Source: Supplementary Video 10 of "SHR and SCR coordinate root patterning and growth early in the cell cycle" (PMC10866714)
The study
The authors use live imaging and an inducible system to study how the transcription factors SHORTROOT (SHR) and SCARECROW (SCR) affect cell division in the root. The shr2 mutant has a single ground tissue layer. Proliferative (anticlinal) divisions add cells within a file; formative (periclinal) divisions split it into two layers, endodermis and cortex.

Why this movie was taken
To compare induction after different cell cycle treatments. Three growing shr2 roots carry dexamethasone-inducible SHR-GFP (green), transcribed in the central tissues. Magenta is nuclear H2B-RFP from the ground-tissue-specific EN7 promoter (frame label and genotype; the caption's colour key says SCR-mKATE2, apparently an error). Pre-treatment lasted 17 h: left, control (no drug); middle, 10 μM hydroxyurea (G1/S); right, 2 μM oryzalin (G2/M). All then received 10 μM dexamethasone. Registered median longitudinal confocal slices; printed clock 00:20:00 to 14:20:00 (apparently h:min:s), about 30 min per frame. Scale bar length not given.

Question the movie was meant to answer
Does the cell cycle stage at which roots were synchronized affect when ground tissue cells divide after SHR induction, and in which orientation?

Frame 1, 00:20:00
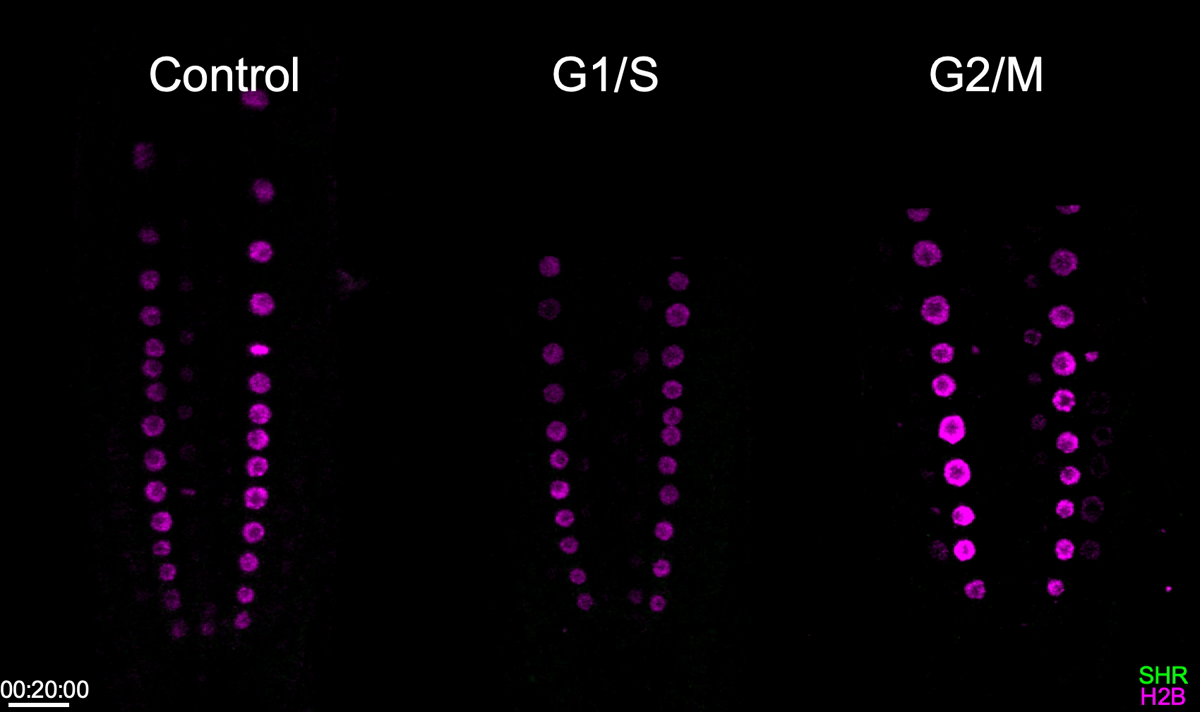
In these shr2 roots, one ground tissue layer surrounds the stele, so a median slice cuts it as a single file of H2B-RFP nuclei on each flank, converging toward the stem cell niche at the tip. In wild-type roots, SHR is made in the stele and moves one layer outward, where it works with SCR to switch on targets including the cyclin CYCD6;1. The cell then divides periclinally into endodermis and cortex. Without SHR, ground tissue cells only add to their file by anticlinal division. Dexamethasone will restore SHR, testing whether a cell's cycle position when the signal arrives sets when and how it divides.

Induction has barely begun: no SHR-GFP is detectable in stele or ground tissue, and every file is still single. The control is cycling, with one nucleus condensed into a metaphase-like plate lying across the file, which predicts an anticlinal division. The hydroxyurea root, starved of dNTPs, has round interphase nuclei and no mitotic figures, as expected for a G1/S block. Several oryzalin-treated nuclei are larger and brighter, consistent with replicated DNA held without a spindle, though brightness could also reflect expression or imaging differences between roots, and nuclear size alone cannot prove G2/M arrest.

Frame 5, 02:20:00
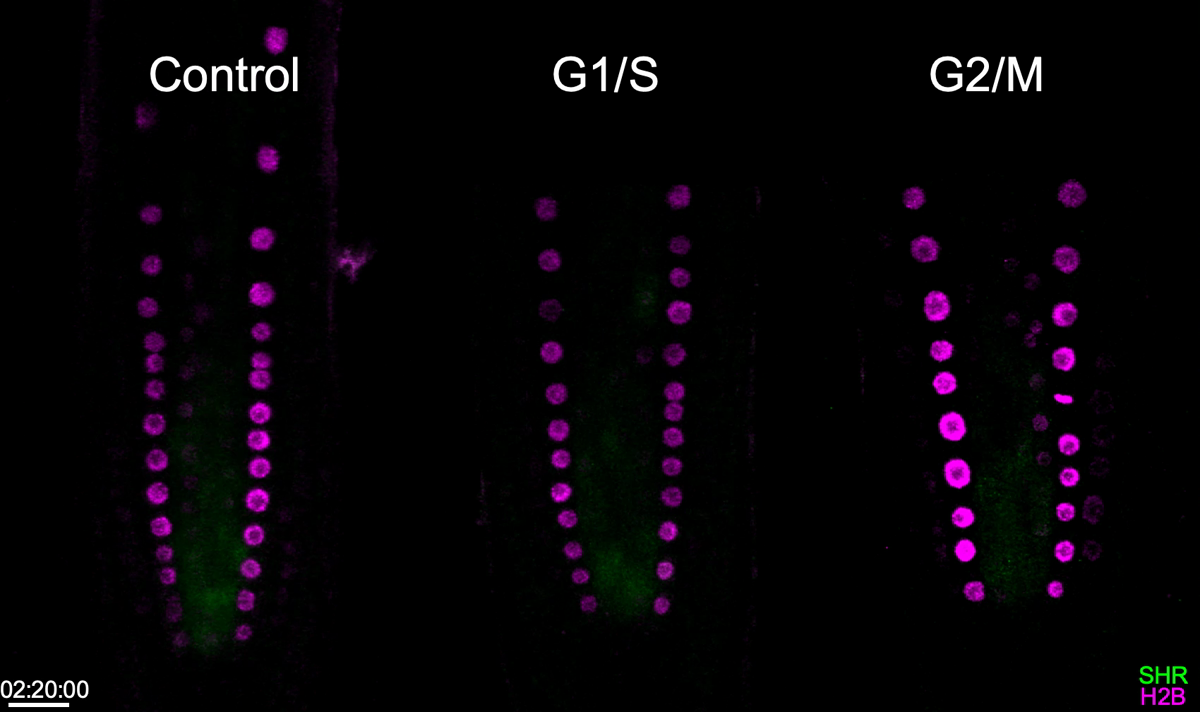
Dexamethasone has now switched on SHR in the stele. SHR-GFP becomes detectable at about 01:20 in the control and hydroxyurea roots and about 01:50 in the oryzalin root. By 02:20 it forms a diffuse signal between the ground tissue files, strongest near the tip and weakest in the oryzalin root. The lag probably reflects transcription, translation and GFP maturation. SHR is also beginning to reach its target layer: a few ground tissue nuclei near the tip of the control and hydroxyurea roots already carry faint SHR-GFP above the surrounding cytoplasm, whereas oryzalin-treated ones do not. In wild-type roots, SHR moves from the vasculature and is retained in nuclei of the adjacent layer [PMC4946880].

The control cell that was in metaphase produced two daughter nuclei stacked along its file within 30 min, confirming the predicted anticlinal division. It was in mitosis before SHR was visible, so its orientation says nothing about the SHR response. The hydroxyurea root still shows no mitotic figures. In the oryzalin root, one nucleus has just condensed into a slightly tilted plate lying across the file. Such alignment suggests a working spindle, so this cell probably either recovered or escaped the block, and it too appears headed for anticlinal division. All files remain single.

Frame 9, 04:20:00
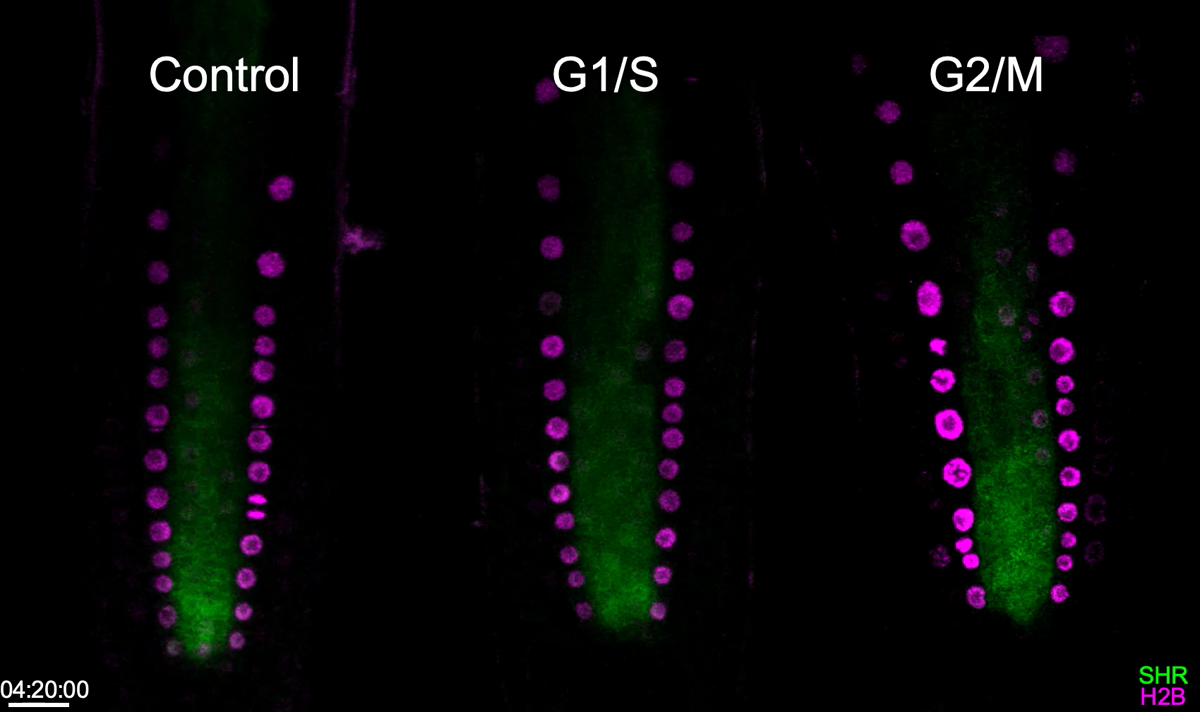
SHR is accumulating in the stele and now also in neighbouring ground tissue nuclei, yet every division completed so far still adds cells within the file. In the oryzalin root, the cell that held a metaphase plate at 02:20 had two stacked daughters by 02:50. Two cells nearer the tip followed: one was in anaphase at 03:20, and the other went from a plate at 03:50 to two daughters by 04:20. Both pairs are slightly oblique but lie mainly along the file. Chromosome separation shows that these spindles work, supporting recovery or escape from oryzalin. Another nucleus has now condensed irregularly, and a large one has patchy chromatin that may be prophase.

The control has an anaphase or telophase pair, also anticlinal. The hydroxyurea root shows no mitosis, consistent with cells still needing to complete S phase and G2.

Faint nuclear SHR-GFP has spread along much of the hydroxyurea ground tissue near the tip and is clear in the lowest control cells; in the oryzalin root it is only emerging, in a few nuclei, at about 03:50 to 04:20. The oryzalin-treated cells that divided had little or no nuclear SHR-GFP beforehand, so they probably reached mitosis before enough SHR could act.

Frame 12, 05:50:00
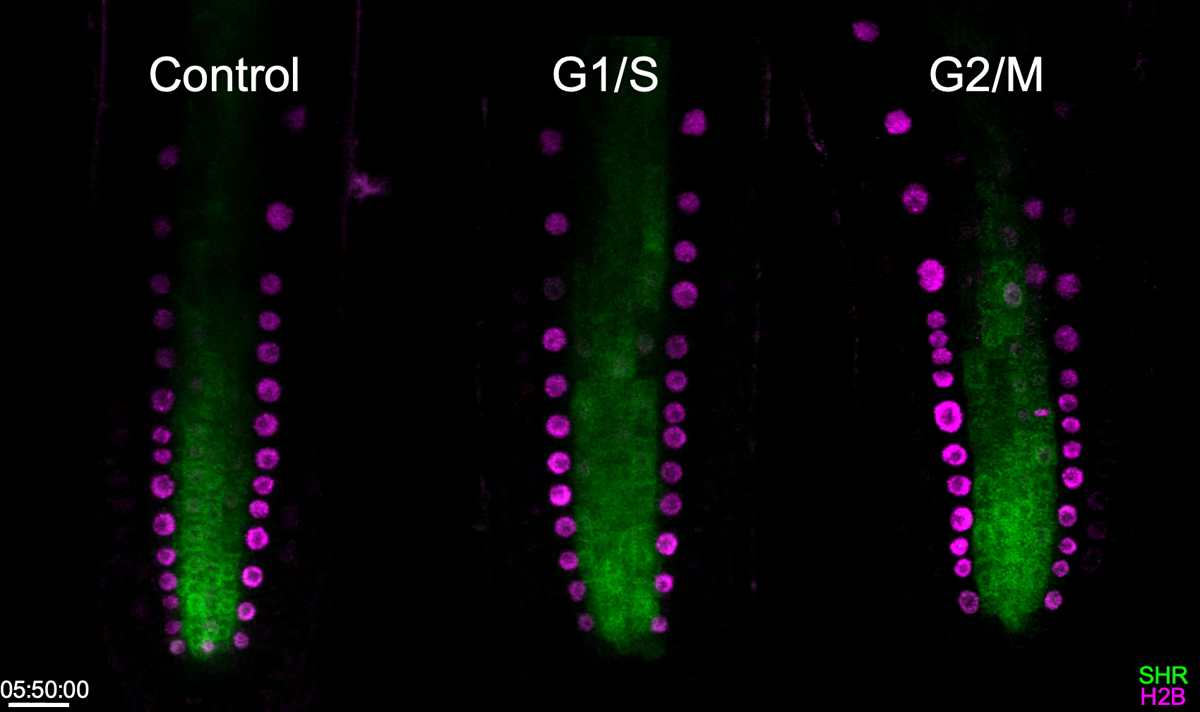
The oryzalin-treated ground tissue has released a cluster of mitoses, all still proliferative. By 04:50, the irregularly condensed nucleus, its neighbour toward the tip and the patchy nucleus had each given two daughters stacked along the file; a fourth pair separated in the opposite file. This confirms the suspected prophase. Such synchrony fits cells held near mitosis dividing soon after the block lifted. Plant division planes are generally marked around G2/M [PMC3395808], so theirs were probably set before SHR could redirect them. One large nucleus on that flank has not divided.

Control cells continue to divide at scattered times: one pair separated along the file near the niche at 05:20, and another stacked pair appeared higher up by 05:50. The near-niche cell carried nuclear SHR-GFP for at least an hour before its mitosis, so a recent pulse of SHR was not enough to turn its division. The hydroxyurea root still shows no mitosis, although SHR fills its stele and faintly labels most ground tissue nuclei near the tip, so its cells are gaining hours of exposure before dividing.

Nuclear SHR-GFP is now clear in several oryzalin-treated cells near the tip too, but no file has become double. SHR has therefore reached ground tissue nuclei without yet producing a visible formative division.

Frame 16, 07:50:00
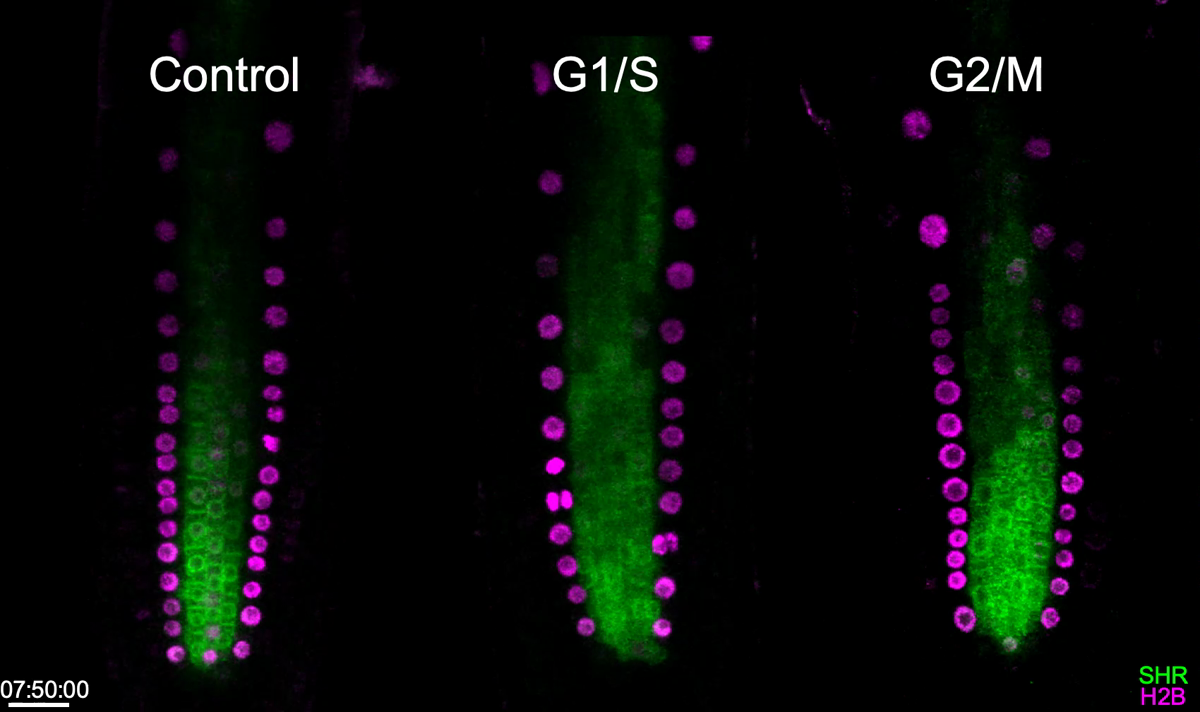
The hydroxyurea root has begun formative division: its first visible mitoses split cells across the file. A ground tissue nucleus that had condensed by 07:20 became two chromatin masses lying side by side at 07:50, one toward the stele and one outward. The opposite flank has a similar pair, beside another condensed nucleus. The future walls are not labelled, but this spindle axis predicts periclinal division into inner and outer daughters. In these cells, faint nuclear SHR-GFP appeared at about 02:20 to 02:50, peaked between about 04:20 and 06:20, then fell before or as chromatin condensed. They thus had about five hours of SHR before mitosis, consistent with SHR acting earlier in the cycle to set division orientation.

The oryzalin root, by contrast, is still adding cells to its files. Its large undivided nucleus formed a transverse plate at 06:20 and two stacked daughters by 06:50. Slightly tilted plates stood on both flanks at 06:50 and had given stacked daughters by 07:20; these two cells had shown faint nuclear SHR-GFP for only about two hours. Control divisions also remain anticlinal, while one condensed nucleus is unresolved.

Neither stele nor nuclear SHR-GFP alone therefore predicts orientation; how long a cell has held SHR before mitosis, and in which cycle phase, probably matters more.

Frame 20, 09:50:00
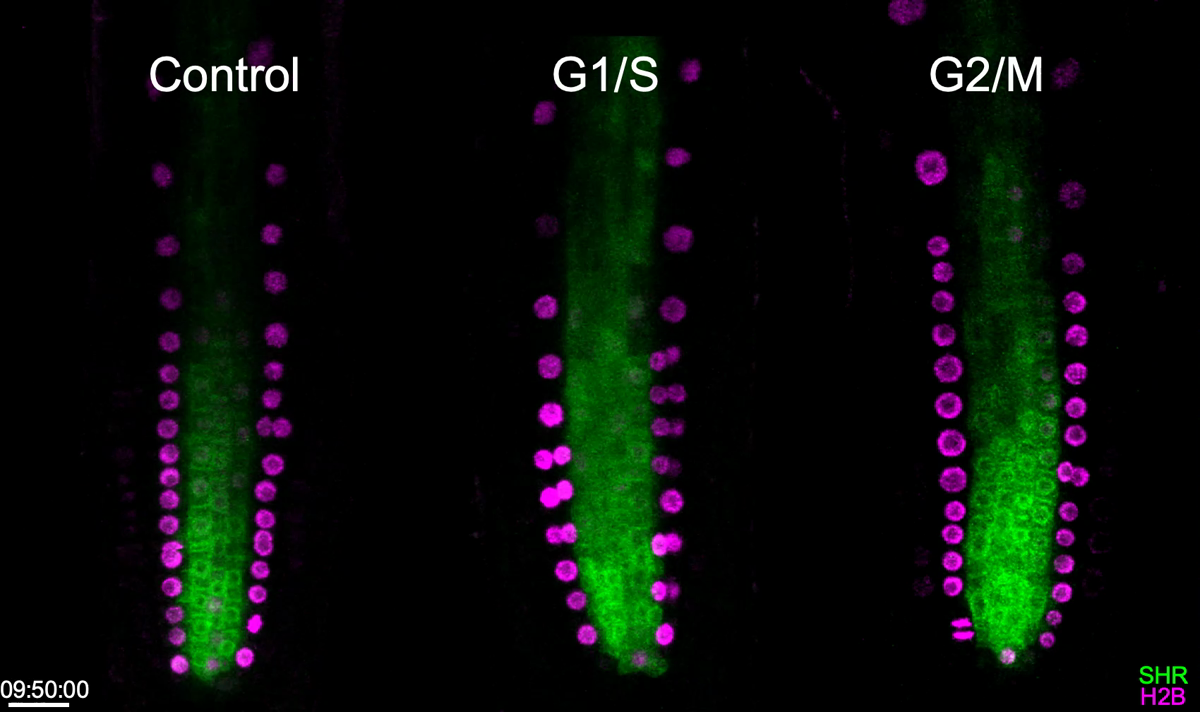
The hydroxyurea root is now undergoing a wave of formative division. Three neighbouring cells on one flank have split into inner and outer daughters. On the other flank, two condensed nuclei at 09:20 belong to a run of four side-by-side pairs by 09:50, with two more pairs nearer the tip. This clustering fits cells leaving G1/S together and passing through S and G2 with SHR present. The first daughters already differ: inner nuclei on the flank that divided first hold SHR-GFP again, while their outer sisters show none. This fits SHR entering from the stele and being held in the adjacent layer, as SCR does in wild-type roots [PMC4946880].

The other roots now respond too, but sparsely. The control's unresolved condensed nucleus gave an oblique, then side-by-side pair by 08:50, its first visible formative division. The oryzalin root produced one by 08:50 as well, from a cell with faint nuclear SHR-GFP for about three hours. Yet two cells near its tip divided anticlinally, one at 08:20 and a previously large one in anaphase at 09:50, although their nuclei had held clear SHR-GFP for hours. Neither time since induction nor SHR dose therefore fixes orientation: these cells may have been committed in a prolonged G2, or their position by the niche may favour file renewal.

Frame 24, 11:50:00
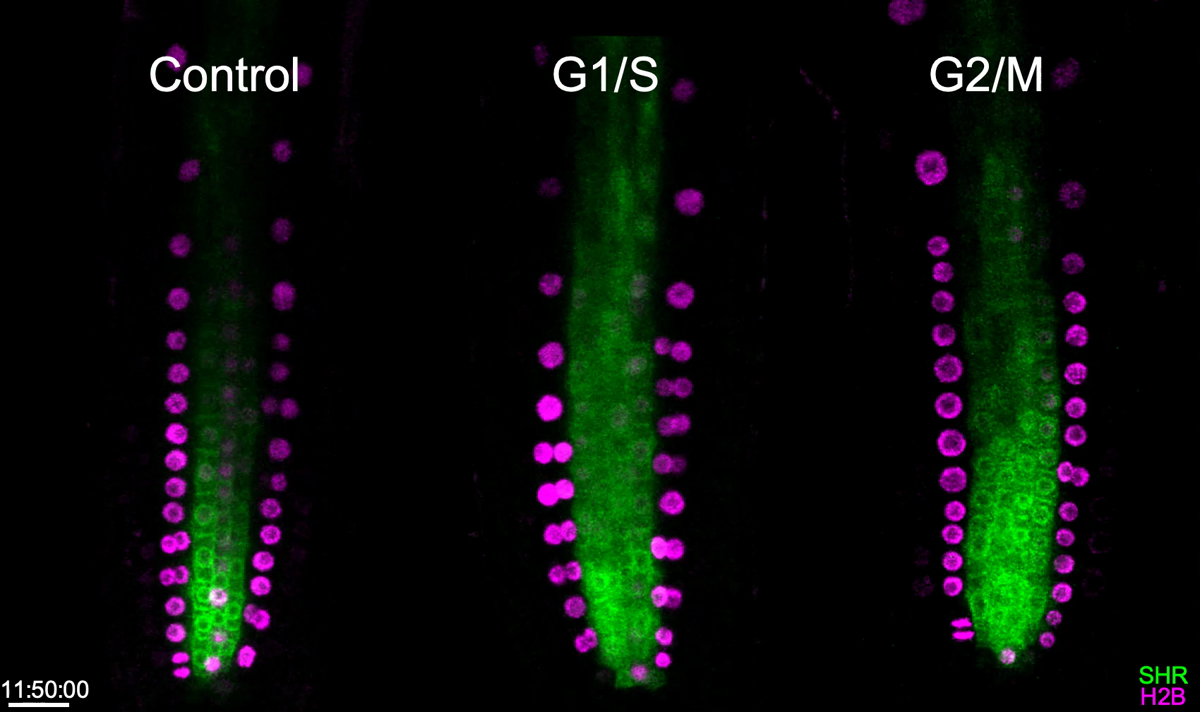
The control root is now joining the formative response, hours after the hydroxyurea root. Its condensed nucleus near the tip became an oblique, side-by-side pair by 10:20, and two neighbouring cells on the opposite flank split into inner and outer daughters by 11:20. These unsynchronised cells probably reach mitosis at different times, so more of those dividing now have passed through earlier cycle stages with SHR present.

The hydroxyurea root extends its double layer tipward, adding a formative pair by 10:50 and an oblique one by 11:50. SHR does not redirect every spindle, however: a cell near its niche divided along the file at 10:20, and a control cell went from a transverse plate at 11:20 to stacked daughters at 11:50. Lack of SHR is not the reason, because both nuclei had held SHR-GFP for hours, among the strongest in their files. Their position suggests initials or young daughters, which probably still renew the file anticlinally.

The oryzalin root is unchanged down to its anaphase figure, so its recording probably stopped; this is not evidence of arrest.

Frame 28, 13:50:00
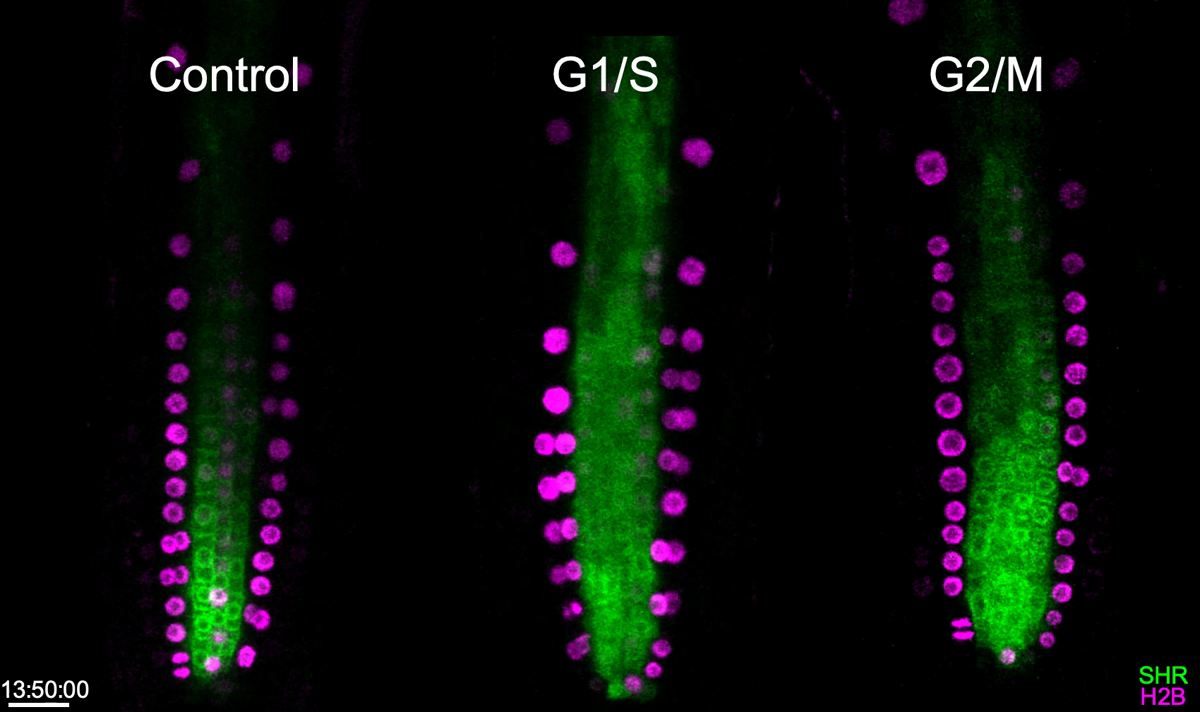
The hydroxyurea root is still extending its double layer, but the main wave of formative division has passed. Only one new division is evident: a round single nucleus between existing pairs near the tip, still interphase-like at 13:20, appears by 13:50 as two small, compact chromatin masses, one toward the stele and one outward, slightly oblique. Its nuclear SHR-GFP was strong at 12:20 and weak by 13:20, the same rise and fall seen in cells that divided earlier. It probably reached mitosis later because it left the G1/S block later or was at another cycle stage.

Earlier pairs persist as rounded inner and outer nuclei, and on the flank that divided first most inner nuclei keep SHR-GFP while outer ones lack it. The two-layered organisation is therefore holding, though walls are unlabelled and H2B-RFP in both daughters cannot separate endodermal from cortical fate. Farther from the tip, several large nuclei remain single while their spacing lengthens by roughly an eighth to a quarter. The root is therefore still growing, and these cells are probably leaving the division zone despite SHR in the adjacent stele.

The control is now unchanged since 11:50, as is the oryzalin root; both recordings have probably ended, so their later responses cannot be compared.

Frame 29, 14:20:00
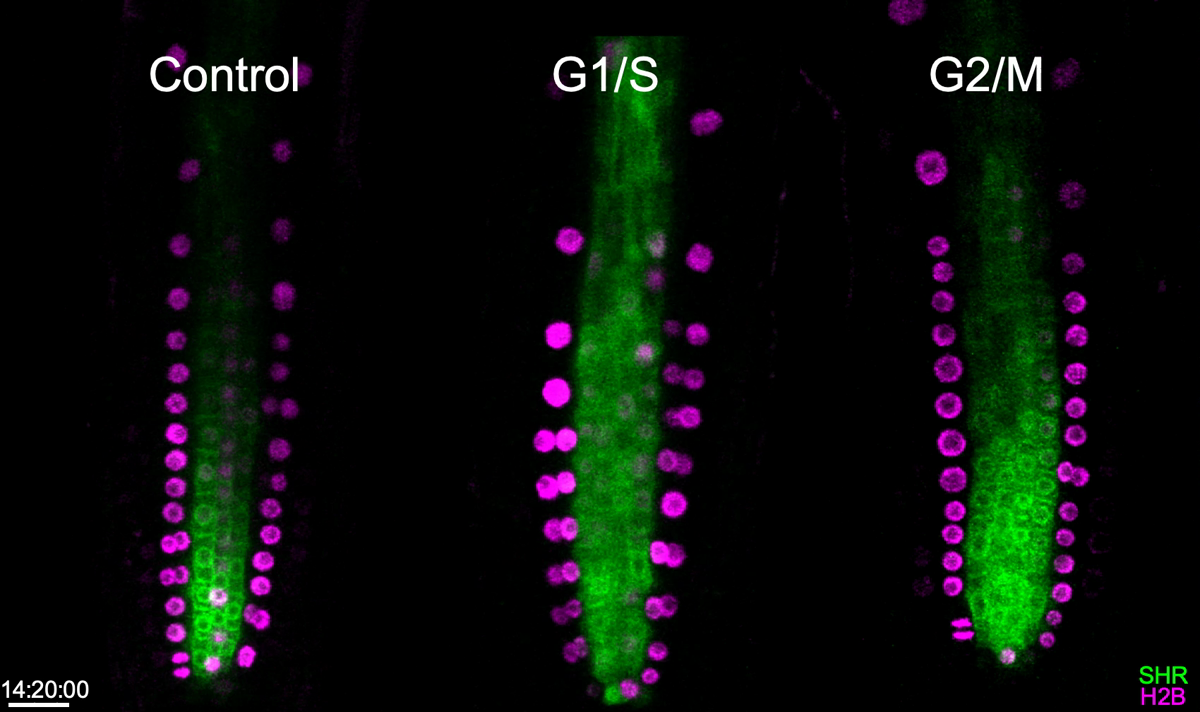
The hydroxyurea root is consolidating its second layer, with no new mitosis evident. The compact chromatin masses of the late-dividing cell have become two rounded nuclei, one inner and one outer, so that division has returned to interphase. A single nucleus with only weak SHR-GFP still sits between paired neighbours, showing that even adjacent cells did not all respond. Farther from the tip, large nuclei stay single; the spacing of the most distant pair on one flank grows by about a tenth while the next hardly changes, consistent with cells elongating as they leave the division zone.

Across the movie, oryzalin-treated cells divided earlier and mostly anticlinally, while hydroxyurea-treated cells divided later but mostly formatively; the control was scattered and mixed. In hydroxyurea-treated cells a faint nuclear SHR pulse preceded formative division by hours, whereas oryzalin-treated cells mostly met SHR shortly before mitosis or not at all. This supports a model in which SHR must act before late G2, probably around G1 or S, to redirect division. One root per treatment, weak ground tissue SHR-GFP, niche cells that divided anticlinally despite strong SHR, and the frozen control and oryzalin recordings limit that inference.

